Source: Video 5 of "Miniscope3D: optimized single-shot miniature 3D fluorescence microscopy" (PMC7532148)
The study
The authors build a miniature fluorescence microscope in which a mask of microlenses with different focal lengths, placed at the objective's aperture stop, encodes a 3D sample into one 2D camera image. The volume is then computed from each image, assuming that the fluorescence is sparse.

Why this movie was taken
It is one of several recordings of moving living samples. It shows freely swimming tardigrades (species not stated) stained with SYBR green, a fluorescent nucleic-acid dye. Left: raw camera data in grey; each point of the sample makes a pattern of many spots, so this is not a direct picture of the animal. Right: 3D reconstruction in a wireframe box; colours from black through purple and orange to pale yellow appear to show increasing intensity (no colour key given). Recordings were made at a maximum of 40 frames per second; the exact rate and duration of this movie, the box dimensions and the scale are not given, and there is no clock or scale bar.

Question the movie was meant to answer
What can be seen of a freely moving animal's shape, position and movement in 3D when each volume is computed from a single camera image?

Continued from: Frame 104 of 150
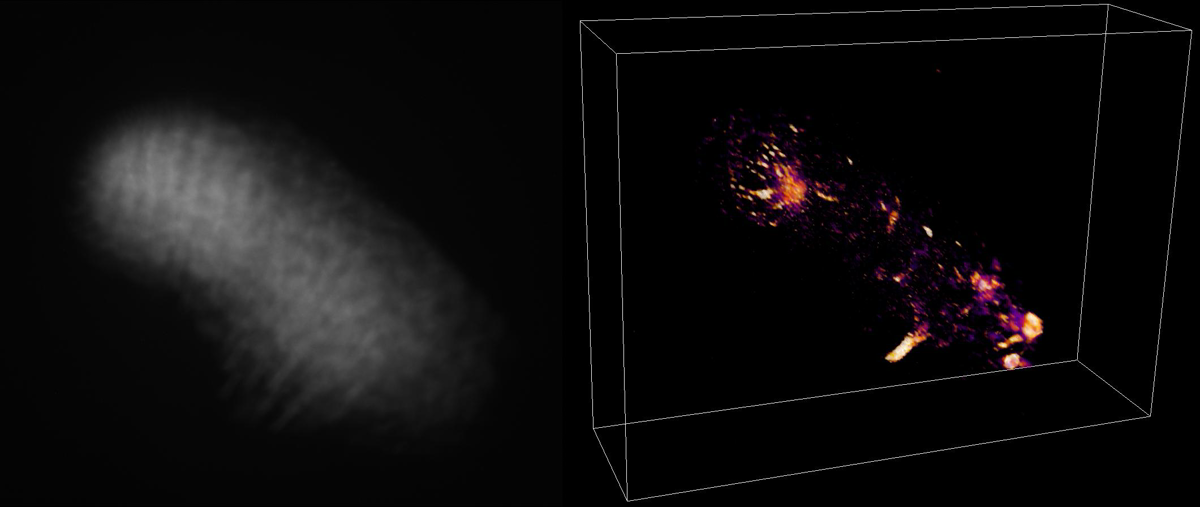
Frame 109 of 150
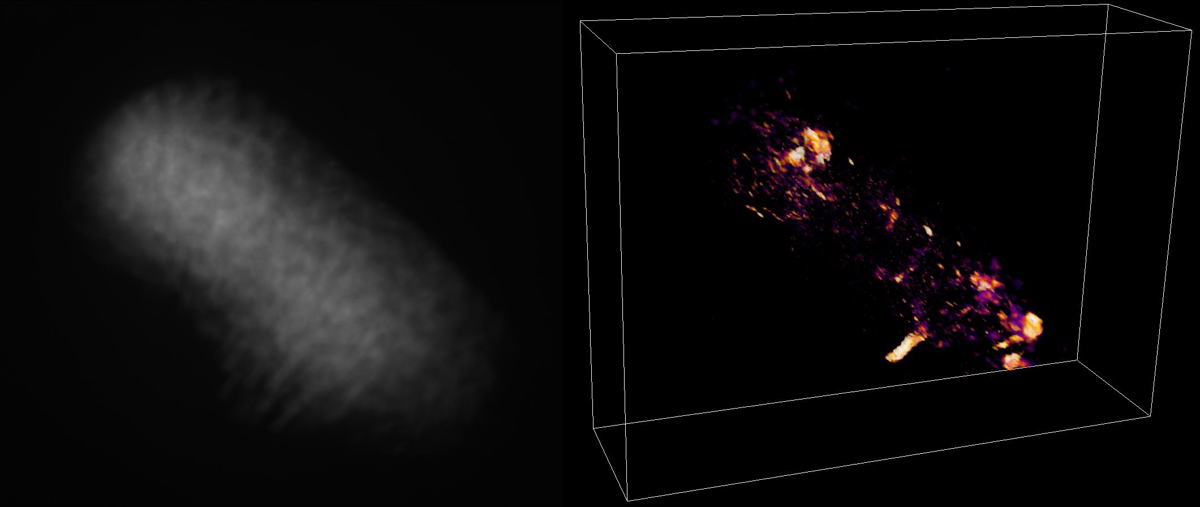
The tardigrade carries its free end further across to the side opposite the probable leg, extending the outward swing that closed the small loop. The stained tip takes its largest step first, nearly pauses mid-interval, then moves on in smaller steps toward the opposite edge. The raw pattern's leg-side hollow flattens and its opposite shoulder fills out, so the free third has really shifted.

Longitudinal muscles opposite the probable leg are probably shortening while the leg-side muscles yield. Pressure and elastic recoil could straighten the trunk, but the tip's position near the opposite edge suggests active pull as well. A twist or continued swing through depth could look similar.

The tip also condenses from a diffuse patch into a compact, lobed mass. Clustered head tissue is possible, but its lobes change between frames, so they cannot be identified as brain or other organs. The mid-trunk, probable leg and terminal masses stay fixed: the free end now explores the other side without stepping.

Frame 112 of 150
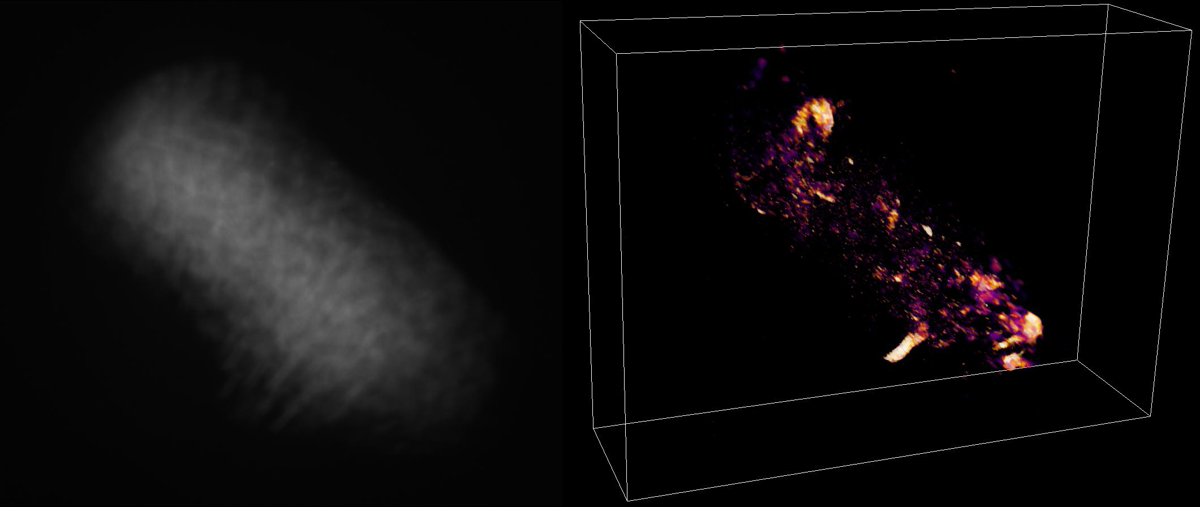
The tardigrade now pushes its free end outward as well as further from the probable-leg side, turning the sideways swing into a small reach. The stained tip barely moves at first, makes one quick step away from the trunk, then continues in a smaller one. The raw pattern supports this, with its far shoulder rising and its leg-side hollow flattening into a straighter band.

Longitudinal muscles opposite the probable leg are probably still pulling while others relax, letting body fluid re-extend the end. A turn back from depth into the plane of view could also lengthen it.

A streak in the trunk, well behind the tip and farther from it than the probable leg is long, stays put, as do the mid-trunk spots, probable leg and terminal masses. The hinge therefore probably lies between that streak and the tip, leaving a substantial free section to bend.

The tip's separate lobes merge into an arch open toward the trunk. This could be stained tissue around a less stained core, such as head tissue around the foregut, but changing orientation or reconstruction could produce the same shape.

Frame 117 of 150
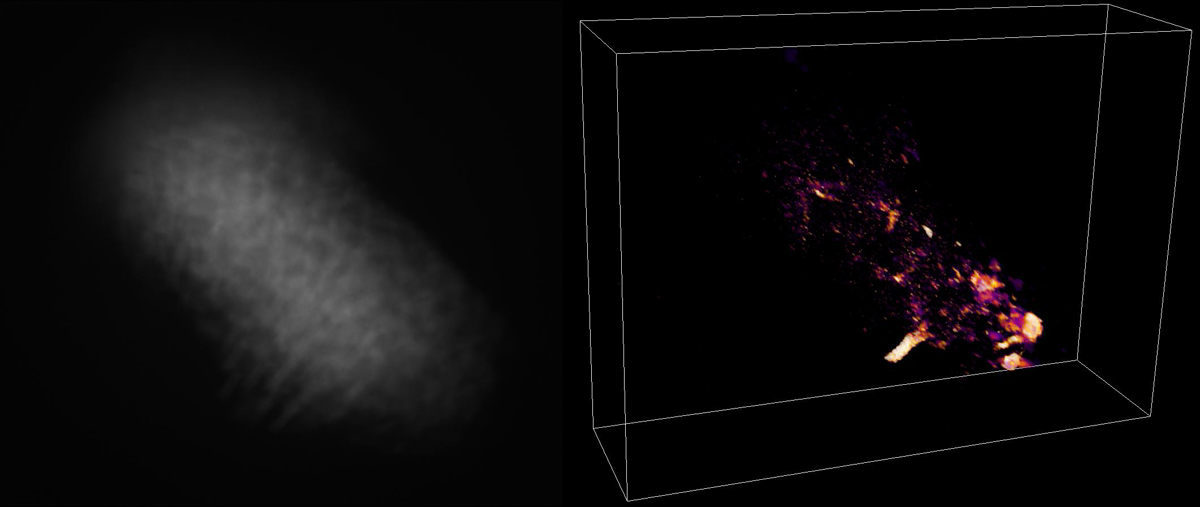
The tardigrade extends its reach, then abruptly throws its free end into a new position, the fastest change so far. The stained tip first steps slightly outward, then slides further from the probable-leg side, flattening and dimming. A frame later it has left that spot: a faint patch lies well beyond it, joined to the trunk by a neck of dots, and the raw pattern gains a dim, straight extension. The end has therefore probably shot straight out. By the last frame the tip has no clear signal, and the raw light forms a shorter bright band surrounded by a broad, soft haze.

Opposing longitudinal muscles probably relaxed together, letting pressurised body fluid push the end out, before a one-sided contraction swung it through depth. The haze fits tissue out of focus or moving during the exposure, so the tip has probably not retracted, though shortening is possible. Weak signal lay near that patch earlier, but it was fainter and had no neck.

The streak behind the bend, mid-trunk spots, probable leg and terminal masses stay fixed, so even this fast movement scarcely disturbs the rear.

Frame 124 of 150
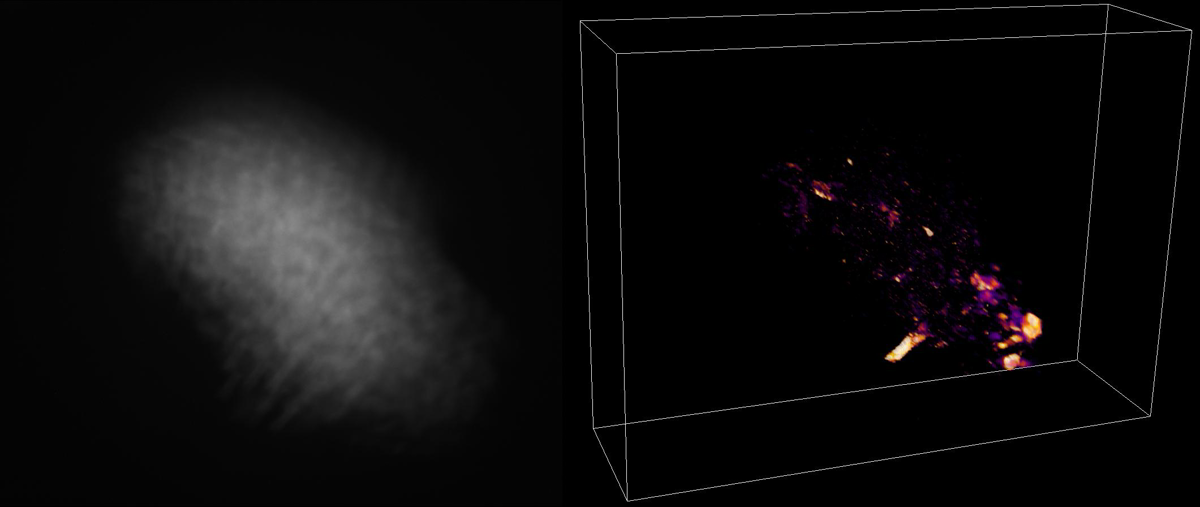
The tardigrade throws its free end into a strong bend away from the probable-leg side, reaches outward, then snaps it back. The stained tip reappears abruptly on that far side and brightens almost in place. It then extends outward on a dotted neck of trunk, begins to withdraw, sweeps rapidly toward the body and loses its signal. The raw pattern confirms this, hollowing on the far side, then rounding into a compact, brighter oval.

Longitudinal muscles on the far side probably shorten first. Partial relaxation then lets body fluid lengthen the bent end, and renewed contraction pulls it in. The final blunt shape could mean curling through depth or true retraction; the general dimming also affects the still trunk, so it is probably a reconstruction effect.

The tip's return shows that its earlier loss was not lasting withdrawal, and a long section beyond the fixed streak takes part in the bend. The probable leg and terminal masses stay still, so the free end can bend strongly to opposite sides over a steady rear.

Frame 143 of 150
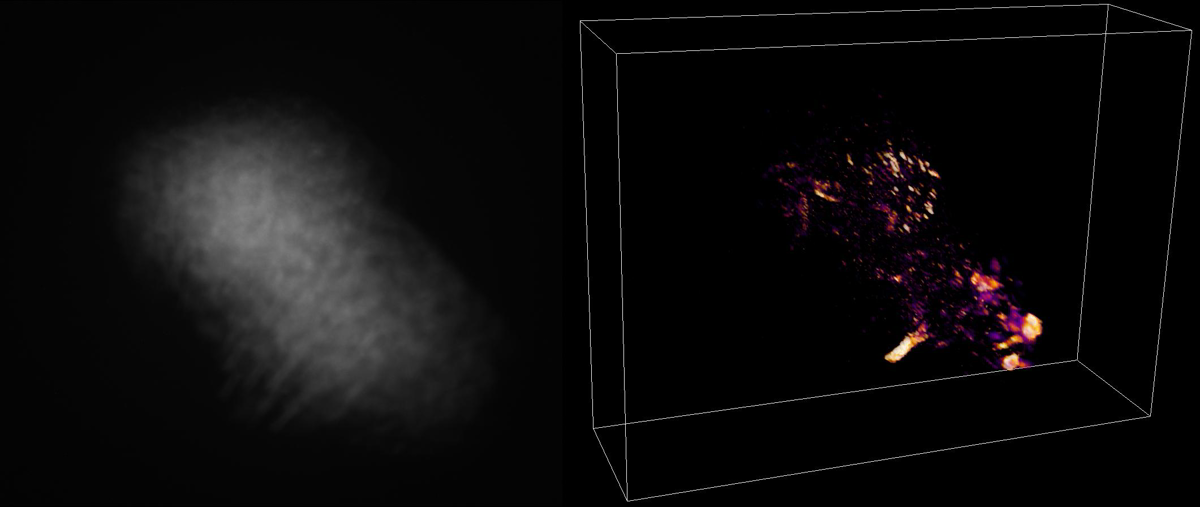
The tardigrade keeps its free end tucked as a blunt curl on the side away from the probable leg, gathers it in further, and then holds it. A dotted, rounded outline returns first as a broad arc. Its far edge draws toward the trunk in two small steps, soon after the snap and again at about frames 134 to 138, then stops. The raw pattern's far-side notch forms and deepens until about frame 137 and changes little afterwards, so the posture really changes.

Far-side longitudinal muscles probably tighten the bend and then hold it against body-fluid pressure. Retraction or a turn through depth could also make the outline smaller; the tip never shows as a separate mass, so these cannot be told apart.

The dots rearrange while the edge moves and keep their pattern once it stops. They probably lie on the stained body surface; whether each marks an epidermal nucleus stays open. One long-lived mid-trunk spot disappears between frames 132 and 133, beside the tucked edge, perhaps because the folded end now crowds its signal. The trunk streak and the other mid-trunk spots, probable leg and terminal masses stay still.

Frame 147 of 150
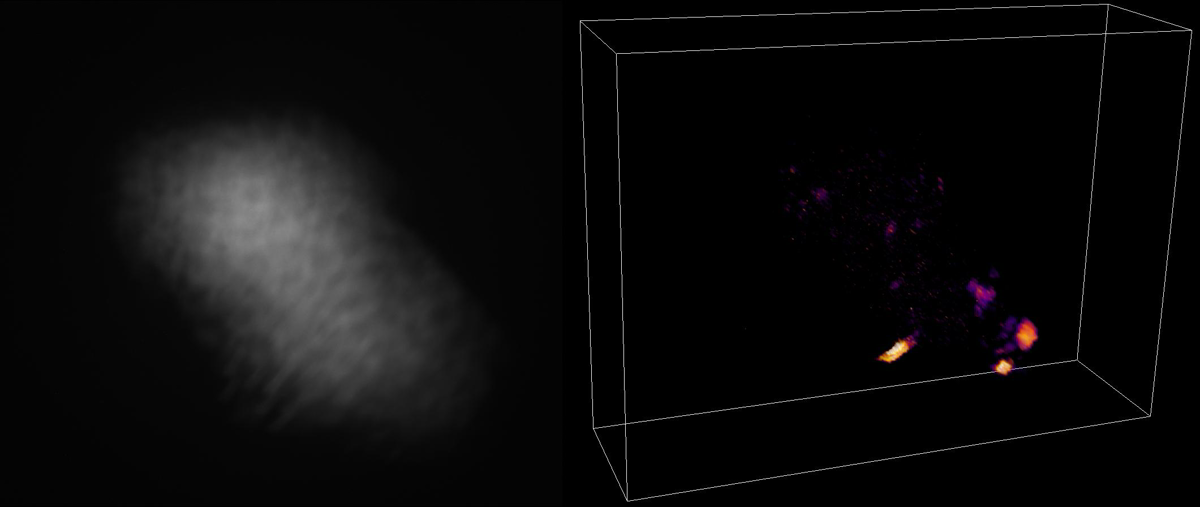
The tardigrade holds its far-side curl almost unchanged, then in the last frame shifts its whole body toward the probable-leg side. The raw notch keeps its depth through frame 146, although the dotted outline of the free end thins and loses its bright dots; only in the last frame does the notch become shallower. Far-side longitudinal muscles may then be relaxing, but a body shift or turn through depth could look similar, because no tip emerges to show where the end has gone.

The terminal masses creep that way from about frame 145 and then step together with the faint mid-trunk spots. The probable leg's base steps too, but its outer end scarcely moves, so the leg already looks shorter. The leg may be folding or retracting as the trunk moves onto it, perhaps with the foot held. Recoil from the free end is another possibility, and water flow or chamber movement cannot be excluded. The step shows that the rear is not rigidly fixed.

The signal dims across the whole animal while the raw light stays strong but loses its fine detail, so the animal probably moved during the exposure.

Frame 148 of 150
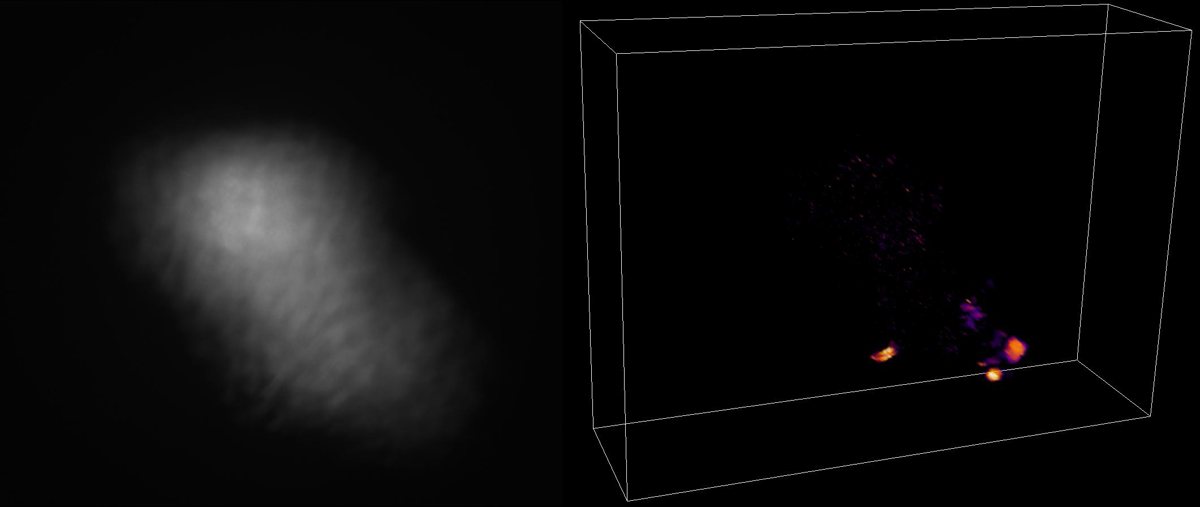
The tardigrade keeps shifting its whole body toward the probable-leg side, faster than in the previous frame. The terminal masses travel further that way than the leg does, and the two masses draw closer to each other while their distances from the leg hardly change. The rear may therefore be tilting through depth, although local contraction could also bring the masses together. The probable leg is now only about half its length two frames ago, because its base has moved well toward its outer end. It may be retracting, folding under the trunk or foreshortened, and one such change does not show a stepping stroke.

The free end brightens and rounds in the raw pattern, and the far-side hollow returns only partly, so renewed bending by far-side longitudinal muscles is possible but not clear.

The raw light is at its most smeared and the reconstruction at its dimmest, as expected of fast movement within the exposure. At this small size, water drag should stop coasting almost at once, so the continued shift suggests ongoing force, muscular or from moving water, rather than passive recoil. It weakens the case for firm rear anchorage.

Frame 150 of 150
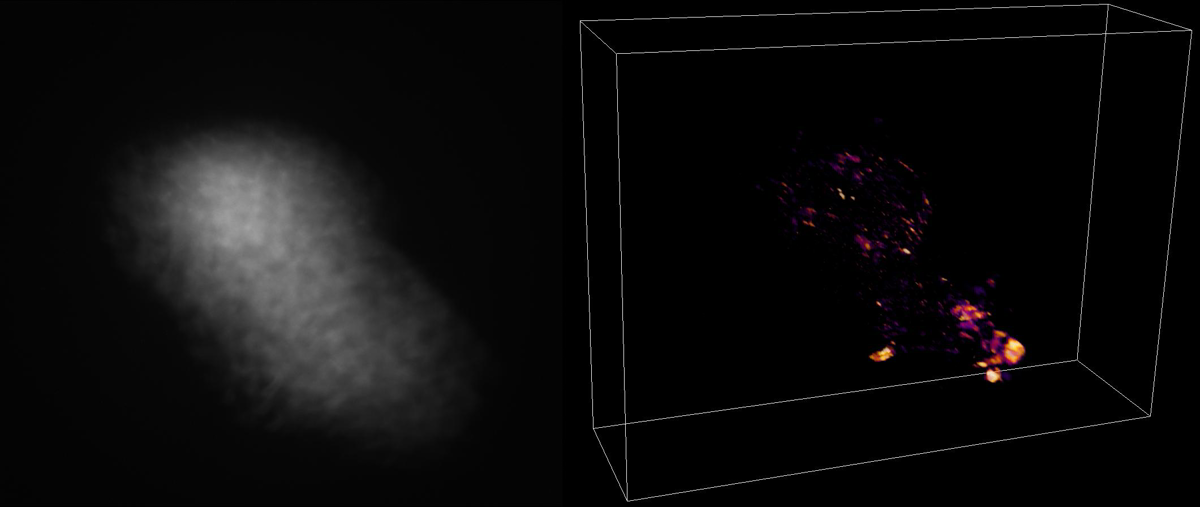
The tardigrade stops its whole-body shift almost at once and settles in the new position. The probable leg and both terminal masses now stay nearly fixed, and the leg stays short, at about half its earlier length, so no stepping stroke follows. Over the whole shift the leg's outer end has moved less than half as far as its base, which fits a leg folding or retracting as the trunk closes on a held foot, though foreshortening could look alike. Stopping this abruptly fits strong water drag once the force ends. The rear does not spring back, which argues against a brief elastic tug on a firm foothold.

The free end keeps its blunt, rounded curl. Several dots hold their places over the last two frames, and the far edge draws in only slightly. Far-side longitudinal muscles are therefore probably holding tension against body-fluid pressure, with little further shortening.

Stained structures return across the trunk as the raw light changes from streaks to fine speckle, so the recent dimming probably came largely from the animal moving during the exposure.

Across the movie, the trunk bends vigorously to both sides in a searching-like way over a rear that shifts only occasionally, without clear stepping. Which end is the head remains unproven.

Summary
The tardigrade moves here mainly by bending its trunk. From other work, longitudinal muscles pull on a flexible cuticle kept taut by body fluid; no muscle is visible here, so their roles are inferred. Times are frame numbers because no clock or frame rate is given.

The animal starts sharply bent (frame 1) and folds its free end (10–21). It pivots its whole trunk by about 14 degrees (20–32), near the probable leg's base, then unfolds and reaches out by 45. It curls toward the probable-leg side by 49–56, draws in and curls again (60–86), and releases by 95. A small loop (104) leads to a reach away from that side (109–112). A fast swing loses the tip by 117, and a strong bend and snap back follow by 124. A blunt curl tightens until about 137 and then holds.

The rear is steady between these moves but not fixed: it turns at 20–32 and shifts sideways at 147–148, settling by 150. No clear stepping appears. The free end behaves like a searching head, but its identity is unproven.

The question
Partly. Successive volumes follow large changes in posture, and the raw light pattern changes with them: the initial bend (1), leg-side curl (49), partial release (95) and final blunt curl (150). They also follow a stained tip, a probable leg and two terminal masses, and show the trunk pivot (20–32) and the body shift (147–150).

Shape is incomplete. The tip vanishes by 117 although raw light remains, and trunk dots appear, rearrange and fade, though they hold their pattern while the animal pauses. At 147–148 the animal moves fast enough to smear the raw image and empty the volume. The box is shown from a single angle, so swinging through depth cannot be separated from retraction. Without a scale or frame rate, size and speed cannot be measured. Walking and swimming strokes are not shown.

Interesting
First, the free third bends repeatedly over a rear that stays nearly still from about 45 to 146. This could mean regional muscle control with hind-leg grip, or simply greater drag on the rear. I am confident of the pattern, not the cause. Film head and claws in brightfield alongside, with and without a surface to grip.

Second, the probable leg and terminal masses stay bright until the final shift while trunk signal varies. They could hold dense nuclei or leg glands, carry microbes, or take up more dye; the reconstruction may also favour compact objects. Animals in two other recordings of the study also carry a very bright mass at one end, so this is not peculiar to one animal. Confidence in any one source is low. Confocal imaging of fixed animals with a second DNA stain, plus bacterial probes, would test this.

Third, the rear moves twice by about half the leg's length or more: a slow rigid pivot (20–32) and a quick sideways shift (147–148) that stops without springing back. In the second, the leg halves in length while its outer end moves least, as if the trunk closed on a held foot. Legs working on a surface could explain both, but water flow or chamber movement cannot be excluded; confidence is low to moderate. Timed recordings with claw imaging and tracer beads would separate grip changes from trunk forces or water flow.

